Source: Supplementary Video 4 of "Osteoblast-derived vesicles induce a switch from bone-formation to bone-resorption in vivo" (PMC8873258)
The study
The authors image mouse osteoblasts, the bone-forming cells, in living skull bone and in culture, and study small vesicles (about 1 µm or less across, called SOVs) that come from mature osteoblasts. They test what these vesicles do to osteoblasts and to osteoclasts, the bone-resorbing cells.

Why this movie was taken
It is an in vitro experiment in which vesicles are labelled separately from the cells. Primary osteoblasts from Col2.3-ECFP reporter mice, cultured for 10–14 days, carry ECFP in mature osteoblasts (cyan). SOVs were collected from primary osteoblasts cultured for 14 days, stained with the red membrane dye PKH26, washed and added to the cells (red). Single panel, confocal time-lapse microscopy. The printed clock runs from 0 to 30 min; the interval between frames is not stated. Scale bar 10 µm; playback 600× real time.

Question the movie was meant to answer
Where are the red-labelled vesicles relative to the cyan osteoblasts, and does their position or number in relation to the cells change over time?

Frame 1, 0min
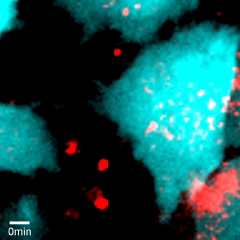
Mature osteoblasts build bone by secreting collagen matrix, and the Col2.3 promoter, a fragment of the type I collagen promoter, marks them here by driving ECFP. These cells also release SOVs, membrane-bounded packets that could carry signals to other bone cells. The experiment supplies SOVs from separate cultures, their membranes stained with PKH26, and asks whether osteoblasts capture them. A recipient cell could bind a vesicle at its surface, fuse with it, or engulf it and pass it into endosomes and lysosomes.

That encounter is already under way at clock zero. The large, spread central osteoblast carries about 60 PKH26 puncta, clustered beside its brightest ECFP region, probably the thick nuclear area. Such clustering would suit endosomes gathering near the nucleus, but overlap in one confocal view cannot separate vesicles inside the cell from those lying on it. Loading is uneven: the visible parts of the left and upper osteoblasts carry puncta sparsely, whereas the ECFP-dim lower and right neighbours are at least as densely dotted as the central cluster, so strong Col2.3 activity is not needed for heavy loading. Other PKH26 bodies remain in the ECFP-free gaps, either loose or attached to unlabelled cells. Several span 3–6 µm, too large for single SOVs, so they are probably clusters or dye aggregates. A mass over 20 µm across lies mostly over the lower neighbour and touches the central cell, perhaps aggregated vesicles or a heavily stained cell or debris. The neighbour's ECFP shows undimmed across it, so overlap alone does not mean uptake.

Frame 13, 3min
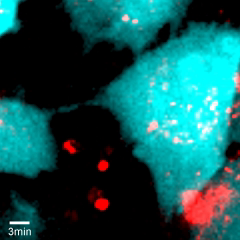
The central osteoblast is rearranging its SOV load, which favours vesicles carried by the cell over vesicles lying passively on it. Within three minutes its PKH26 puncta have regrouped into an arc below the bright ECFP zone, though one large punctum has hardly moved. Three large bodies in the nearby gap shift less than about 1 µm, so stage drift cannot explain this. Their steadiness also suggests they are stuck to the dish or to unlabelled cells rather than floating. Motor transport of endosomes along microtubules probably drives the regrouping, but surface vesicles dragged by moving membrane remain possible, and this time step is too coarse to track single puncta.

The osteoblasts are also moving: a thin ECFP process now spans the gap between the central and left cells, and the upper cell has advanced with its two bright puncta. A lone PKH26 body near it has vanished, through capture, drift or loss of focus. Puncta on the central cell show no clear net gain.

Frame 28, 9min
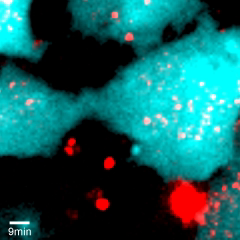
The osteoblasts are remodelling their edges quickly and carrying PKH26 puncta with them. The thin process between the left and central cells has thickened into a bridge about 13 µm wide, probably through actin-driven spreading, though this view cannot show whether the cells have joined or merely overlap. Puncta travel with the left cell by roughly 12 µm toward the bridge between 6 and 9 min, so its apparent gain is partly vesicles entering view.

Two encounters are candidates for capture. At the upper-left cell, a PKH26 body that appeared in the gap by 6 min moves only about 2 µm; by 9 min the cell's advancing edge has reached it. This shows contact, not yet engulfment. Beside the central cell, one roughly 5 µm gap body shifts about 3 µm toward the cell between 6 and 9 min while the other gap bodies stay put. A short process and a small ECFP-bright bump now face it from the cell margin, so an unresolved thin process could be pulling it, but no visible link joins them yet.

The central cell meanwhile pulls its lower end back by 17–20 µm from its 3 min reach. The large mass slides about 8 µm over the same six minutes, largely off the lower neighbour, whose near edge also recedes: ECFP underlies most of the mass at 3 min but little of it at 9 min. It becomes rounder, which favours a stained cell or aggregate outside both osteoblasts. The central cell's puncta stay clustered, with no clear net gain.

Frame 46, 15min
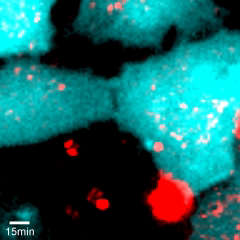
The osteoblasts are now bringing in PKH26 bodies from outside, the best evidence so far that recipient cells act on vesicle material. The roughly 5 µm gap body that had begun to shift toward the central cell by 9 min is gone from its place by 12 min, and a similar body sits at that cell's edge, already overlapped by ECFP, between a small ECFP-bright bump and a short process. By 15 min it lies inside the outline, closer in than the bump. If this is the same body, it moved about 15 µm and then 11 µm while other bodies in the gap barely moved, so drift is excluded. A filopodium or retracting membrane probably hauled it in, perhaps followed by internalization. It could still lie on the surface: ECFP is barely dimmer across the body than around it. The upper-left cell's contacted body is also now roughly 5 µm within its margin.

The large mass shifts about 10 µm away from the lower neighbour as the central cell re-extends against it, so it is not fixed. A dark seam now divides the left and central cells, so the bridge was probably contact rather than fusion.

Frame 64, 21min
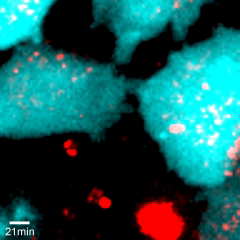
The central osteoblast keeps hold of the PKH26 body it brought in and carries it deeper, which strengthens the case for internalization. The body travels about 12 µm inward, mostly after 18 min, while bodies stuck in the gap hardly move. Much of this is the cell carrying it, because the ECFP-bright bump beside it shifts about 8 µm the same way. Their separation stays near 4–5 µm to 18 min and then grows to 6.5–8 µm, consistent with endosomal transport, although surface membrane flow could do the same. The body looks elongated by 21 min, probably from joining or overlapping a neighbouring punctum, which makes its exact position less certain.

A second encounter develops on the opposite side of the cell. A PKH26-rich band that lay along the margin shared with the right and lower neighbours at 18 min is overlapped by the central cell's bright ECFP at 21 min. The cell may be spreading over a neighbour's load rather than taking it up.

Contact alone does not lead to capture: the large mass separates from the central cell and moves about 12 µm away, so it is a loose aggregate or a stained cell.

The osteoblasts also retract from one another, leaving only a thin strand between the left and central cells. The left cell shows more puncta, but its shift into view may explain that; the central cell's punctum count shows no net rise.

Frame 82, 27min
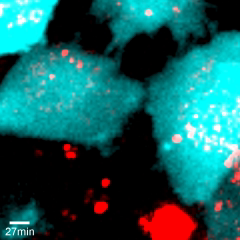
The central osteoblast still holds the PKH26 body it took up, though the signs of independent transport weaken. Body and ECFP-bright bump now shift the same way, and their separation drops to about 4.2 µm by 24 min before returning to roughly 6 µm. Whole-cell remodelling therefore probably explains most of the movement, and the earlier widening gap is weak evidence for endosomal transport. The body is round again, about 5 µm across, near a bright group of puncta, so its elongation more likely reflected overlap than fusion.

The cell re-extends its lower end about 9 µm through finger-like protrusions, probably actin-driven, bringing it back beside the large mass, which is now cut by the edge of view and shifts roughly 5 µm. The left cell's margin advances to within 1–2 µm of a nearly stationary PKH26 pair, without clear contact.

The PKH26-rich band on the central cell's border with its lower and right neighbours broadens, and PKH26 overlapping bright ECFP there grows by about a third from 21 to 27 min. This could be uptake, overlap with the neighbours or material entering view. A body appears in the gap and a bright punctum in the upper cell, but entry into focus is as plausible as arrival. Counted puncta over the central cell do not rise beyond their earlier range, and the left cell's stay near 31–35 although more of it is in view.

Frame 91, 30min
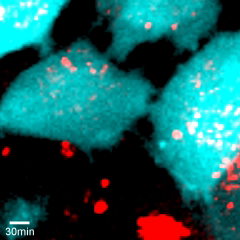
The osteoblasts end the half hour still holding their SOV material, and the captured body now behaves like part of the central cell's interior load. It moves about 2 µm in step with the nearest cluster of puncta, keeping roughly 8 µm from it, while the ECFP-bright bump shifts outward with the margin. Their separation widens to about 9 µm, so the body is not simply tethered to the bump. This suits endosomes held near the nucleus, though one confocal view still cannot prove engulfment.

The left cell's lower edge now touches the formerly separate PKH26 pair. The edge advances only about 1 µm; the pair itself moves about 2 µm toward the cell while the large body lower in the gap stays put, so drift is excluded. The nearest member now overlaps the margin, and a spike of membrane projects into the gap close by. This resembles the start of the central cell's earlier capture and suggests the pair is being pulled, but neither a link to the spike nor uptake is visible. The left cell's own puncta and those of the upper cell shift several micrometres, the upper cell's largely with the cell.

The large mass again moves away from the central cell and partly out of view. More PKH26 appears along the central cell's border with its lower neighbour, by redistribution, arrival or focus change. Overall, vesicles are retained and repositioned, with one likely capture but no demonstrated bulk gain.

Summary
Mature osteoblasts, marked by Col2.3-ECFP, carried and repositioned added SOV material while constantly remodelling their edges. At 0 min the central osteoblast already held about 60 PKH26 puncta beside its brightest ECFP zone, so most association began before filming. By 3 min these puncta had regrouped, which endosomal transport or moving surface membrane could explain.

Between 3 and 9 min the left and central cells formed a broad contact. By 9 min the upper-left cell had also reached a nearly stationary PKH26 body. A roughly 5 µm gap body began shifting toward the central cell between 6 and 9 min, and by 15 min the cell appeared to have drawn it in. The body then moved deeper by 21 min and stayed within the outline to 30 min, mostly moving with the cell. A seam at 15 min suggested that the left and central cells had not fused, and they later drew apart to narrow contacts. Other gap bodies moved little while these events happened, so stage drift did not produce them: some encounters came from cell edges advancing, others from bodies moving toward cells.

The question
The movie answers this partly. PKH26 material lies mainly over osteoblasts, clustered beside the central cell's bright ECFP zone and at least as dense over the ECFP-dim lower and right neighbours, with separate bodies in the gaps (0 min). Positions clearly change: puncta regroup by 3 min, and one gap body present at 9 min probably lies within the central cell's outline by 15 min and remains there at 27 and 30 min. A PKH26 pair moves about 2 µm to meet the left cell by 30 min, without visible uptake.

Number is unresolved. Puncta counted over the central cell fluctuate between about 45 and 70 without a clear net gain. The left cell's count rises as it moves into view, then stays at 31–35 from 21 to 30 min. PKH26 overlapping the central cell's border with its lower and right neighbours grows from 21 min, but it may belong to the neighbours or enter from outside the view. One confocal view cannot prove internalization: the large mass also overlaps ECFP at first without being taken up. The larger bodies are probably aggregates rather than single SOVs, and no dye-only control is shown. In other work, PKH26 particles that are not vesicles could not be told from labelled vesicles by size (PMC12087298).

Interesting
An ECFP-bright bump, seen at the central cell's margin at 9 min, persists to 30 min near the captured body. It could be a bleb, a forming vesicle or an engulfed ECFP-containing fragment; I have low confidence in any one of these. Three-dimensional imaging with a membrane marker and an endosome marker would separate them.

The left cell advances as the central cell's facing edge withdraws after their 15 min contact. This might be contact inhibition of locomotion, which depends on N-cadherin in neural crest cells (PMC4552721), or simply unrelated migration; confidence is low to moderate. Tracking many contacts, with and without N-cadherin blockade and without SOVs, would test it.

The large PKH26 mass slides off the lower neighbour, shifts roughly 30 µm overall and changes shape while nearby gap bodies barely move. It could be a motile, vesicle-laden cell, perhaps a macrophage, or an aggregate pushed by its neighbours. I am confident that it moves, but not of its identity. Nuclear, viability and macrophage staining, with a dye-only PKH26 control, would help.

